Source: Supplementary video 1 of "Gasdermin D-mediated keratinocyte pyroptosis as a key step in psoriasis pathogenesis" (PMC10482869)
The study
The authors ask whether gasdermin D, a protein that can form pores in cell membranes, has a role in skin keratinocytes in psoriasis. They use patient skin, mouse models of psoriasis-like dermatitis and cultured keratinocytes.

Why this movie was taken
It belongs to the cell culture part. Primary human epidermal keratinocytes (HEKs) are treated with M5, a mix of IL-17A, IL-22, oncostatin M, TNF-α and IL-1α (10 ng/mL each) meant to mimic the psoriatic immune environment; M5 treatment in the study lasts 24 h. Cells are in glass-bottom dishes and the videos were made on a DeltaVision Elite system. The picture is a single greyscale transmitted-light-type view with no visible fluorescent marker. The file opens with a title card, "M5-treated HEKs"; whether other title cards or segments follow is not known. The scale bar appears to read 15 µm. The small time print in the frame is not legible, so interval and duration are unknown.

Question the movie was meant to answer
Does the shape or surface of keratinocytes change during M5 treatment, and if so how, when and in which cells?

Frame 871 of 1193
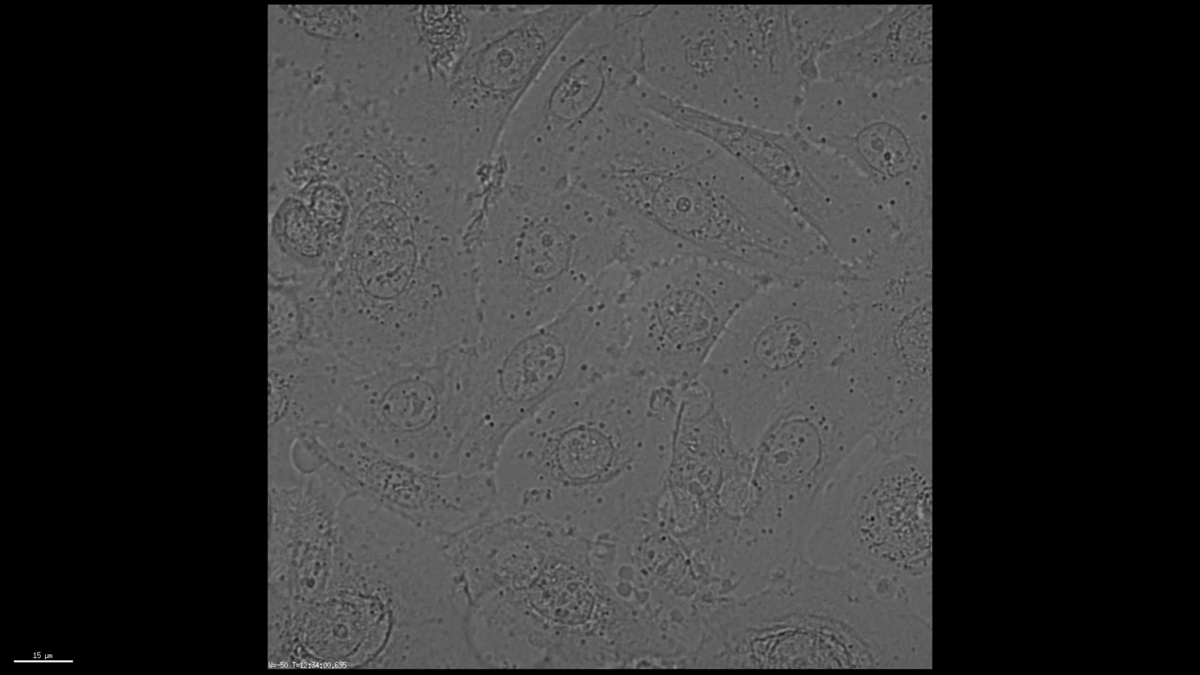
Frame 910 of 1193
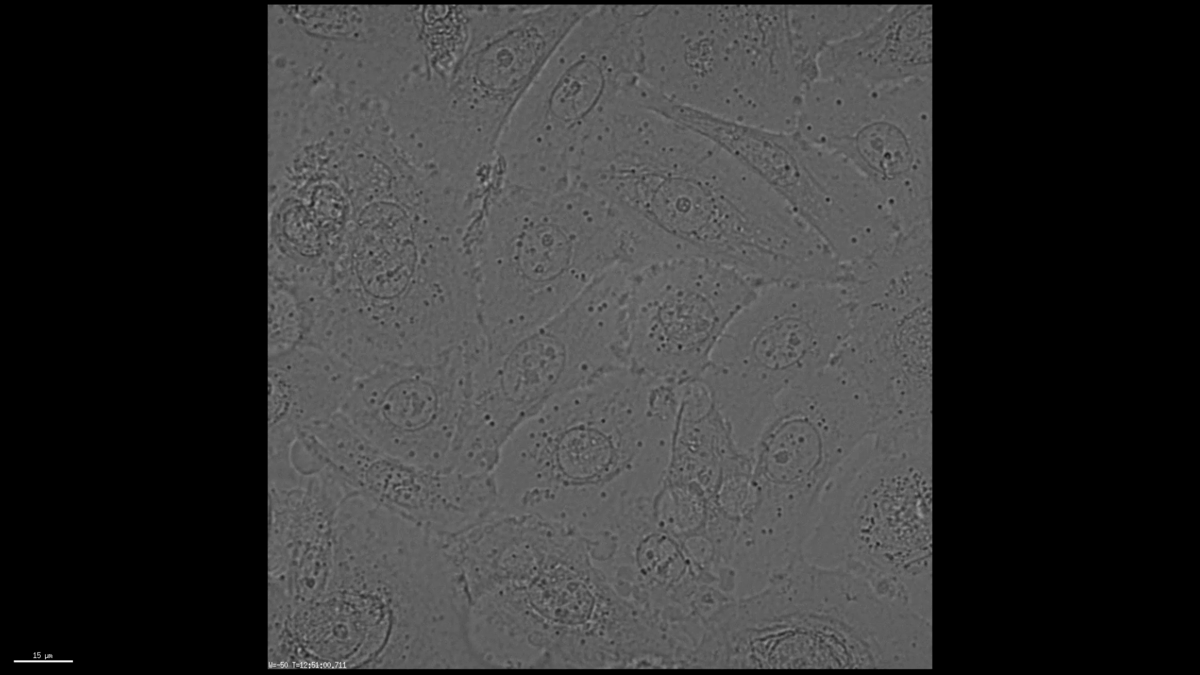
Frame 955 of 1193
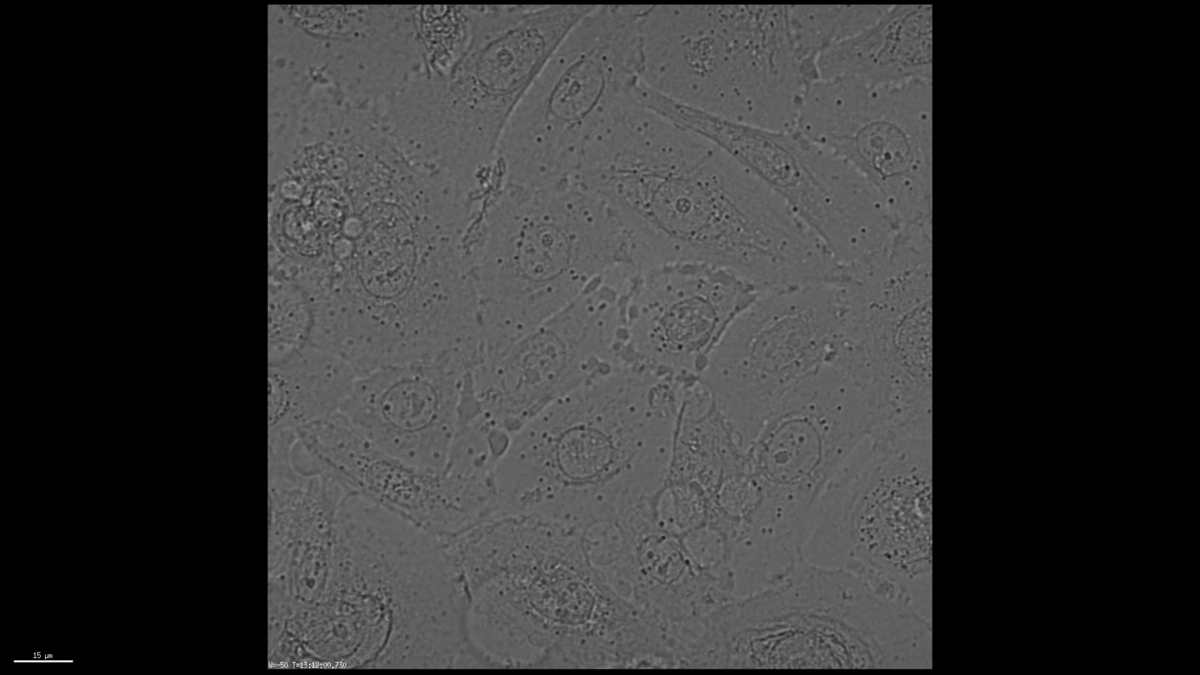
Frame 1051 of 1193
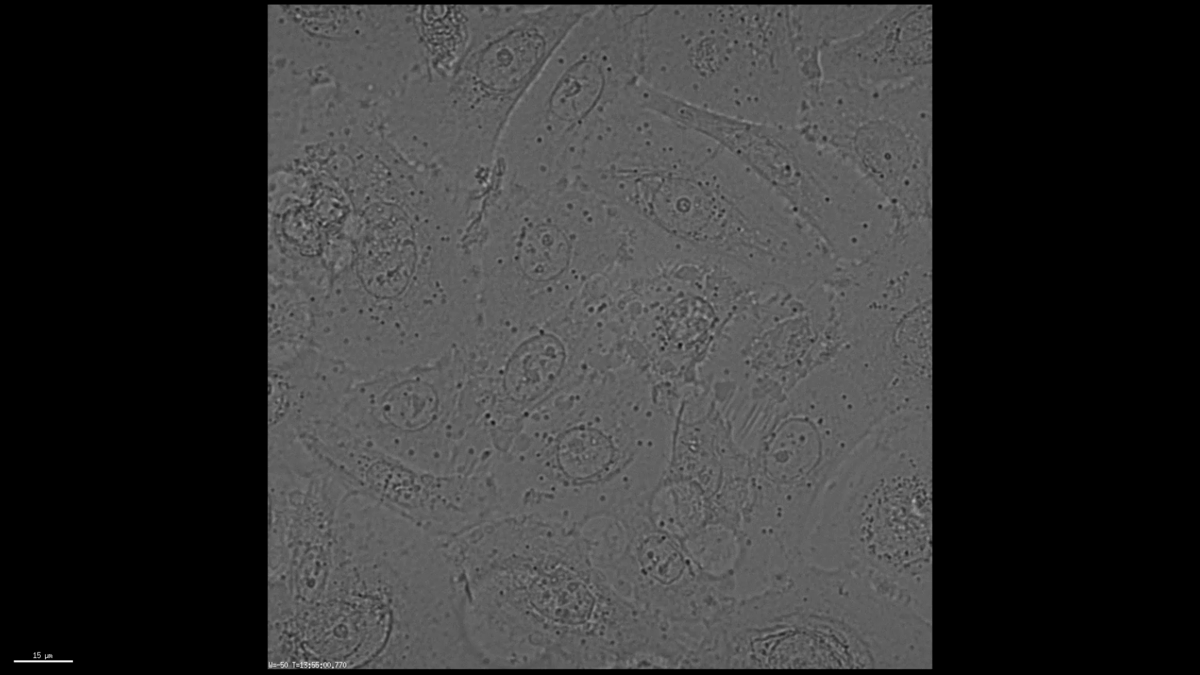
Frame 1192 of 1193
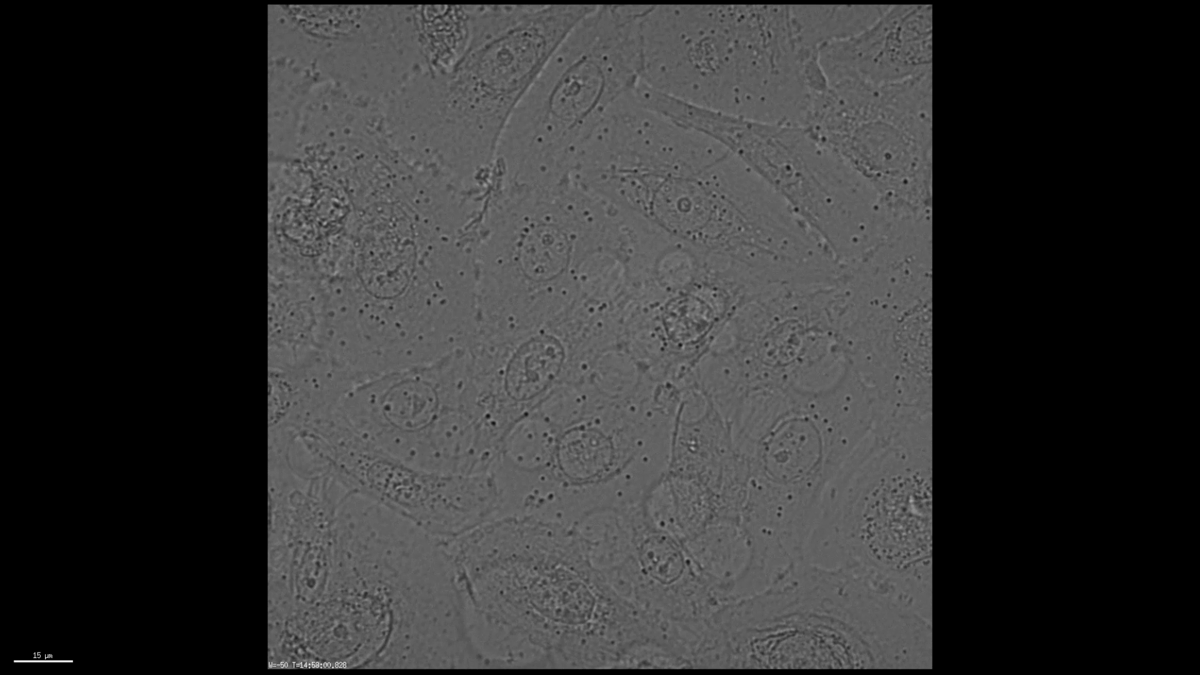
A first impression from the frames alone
Balloons on one cell seem to coarsen: the larger grows while the smaller shrinks or disappears. Seen: the narrow cell's left sphere widens to about 14 µm while its right sphere falls from about 10 to 6 µm. In the lower granular cell, the smaller balloon becomes indistinct around 885-955 while the larger one widens. From the diameters in the notes (1051-1192, treated as spheres), the narrow cell's right sphere loses roughly 110 µm³ and the left gains roughly 150 µm³. These are similar within large errors. Known physics: at equal tension a smaller sphere has higher pressure, so connected balloons drain from small to large. Inference: balloons on one cell may share a fluid space, making the shrinkage fluid transfer rather than repair. Local resealing and uptake, or a local tear, are alternatives.

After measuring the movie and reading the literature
Some bubbles shrink while larger neighbours keep growing
In three of six dying skin cells examined with several membrane bubbles, a smaller bubble shrank over about an hour while a larger one on the same cell kept growing, but whether one causes the other is untested.

Keratinocytes given the psoriasis cytokine mix blow round membrane balloons. The first reader proposed that larger balloons drain smaller ones on the same cell.

The missing tests come first. No dye exchange, z-stack or tension measurement exists, and the one available test, whether loss and gain match, is unresolved. The cause is therefore untested.

The shrinkage itself is real. I calibrated the picture from its bar and clock and fitted circles, with a second edge fit. On the narrow cell two balloons grow together for about four hours. The right one peaks near 10-11 µm, then falls to 6-7 µm, losing at most about 490 µm³/h, while the left goes on to 14-15.5 µm. On the lower cell the smaller balloon reaches 14 µm, then its edges converge and vanish near frame 960 while the larger grows to about 25 µm. Focus and drift are stable and a neighbour's balloon grows throughout.

The pattern holds in three of six multi-balloon cells examined. The third is in the propidium iodide movie, where one balloon grows from 11 to 16 µm as two companions shrink. The other three do not show it: one pair fades without clear shrinkage, one pair fuses, and three balloons at the right of centre all enlarge, though followed for only about 27 minutes.

Several measurements go against drainage. The winner gains about two to four times what a loser gives up. The right balloon slows and stops as a crumpled remnant, where simple drainage should accelerate. The narrow cell's curled tip was as large as the right balloon yet lost little. In the second movie the eventual winner had earlier been smaller than one loser. One fit shows the left balloon speeding up as the right empties, but other fits scatter and the timing is offset by about 16 minutes. An independent leak is at least as good an account as competition.

The source paper speaks only of large bubbles and dye uptake; Figs 2 and 6, Fig. S1 and the uncropped blots add no bubble sizes. The nearest paper is a theory of inward vacuoles in eye endothelium that compete for membrane (PMC9944300). What remains new is a small measured set of outward balloons on dying keratinocytes that behave similarly, without a mechanism. My literature search was limited.

Deciding test: photobleach a soluble marker in one balloon, with z-stacks of all balloons on that cell.

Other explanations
1. Local leak or tear of the smaller balloon: about 40%. For: crumpled arrested remnant; balloons turning into faint ghosts in the PI movie; equal-sized curled tip spared. Against: shrinkage is smooth over about 1 h.
2. Local repair or retraction (cortex rebuilding, membrane uptake): about 12%. For: smooth shrinkage. Against: the similar PI-movie cell becomes PI-positive. No marker.
3. Fusion into the larger balloon: about 5%. It occurs elsewhere as an abrupt step; here collapse is gradual.
4. Focus or occlusion: about 3%. Sharpness flat, drift small, edges converge.
5. Squeezing by the balloon of a neighbour growing from frame ~890: about 3%; it cannot explain the lower cell.

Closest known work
Nearest: PMC9944300 (opened, passages), a model of inward giant vacuoles in eye endothelium: two vacuoles on one cell grow independently, then compete for stretched membrane; one expands and the other shrinks, 'akin to Ostwald ripening'. Same: growth together, then divergence. Differs: theory, inward, living cells. Left as new: measured outward balloons on M5-treated keratinocytes in which one shrinks while a larger one grows, 3 of 6 cells, mechanism unknown.
PMC6391022 (opened): bleb growth by moving cytoplasm within a zebrafish germ cell at constant volume; differs in seconds-long blebs and constant total volume.
PMC5752838 (opened): review; pyroptotic bodies 1-5 µm; nothing on one balloon against another in passages read.
PMC9754625 (opened): ballooning macrophages kept by glycine; no competition in passages read.
PMC12501301 (opened): gasdermin pore repair; no match for bubble, balloon, bleb, shrink.
PMC4632591 (not opened, abstract seen): bleb retraction model.

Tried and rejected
Restricted-arc refit of the left sphere: unstable, debris crosses it at ~760-880 and a neighbour's balloon overlaps later. Ray seam tracking: locked on dark granules, only its kymographs used. Rate cross-correlation: single smooth peaks, offset by 16 min, uninformative. Mass balance for the lower cell: large balloon cut by picture edge. PI colour as a test of shared contents: winner 8.2 against background 3.0, losers 5.0 against 2.0 and 1.0 against 1.0; unequal colour speaks against well-mixed contents, but path length and colour compression make it inconclusive. Fits of P, Q and S before frame ~1100 have low or unrelated scores and were discarded. My first draft's '3 of 4 scorable cells' left out the fusion cell and the three-balloon cell; corrected to 3 of 6.

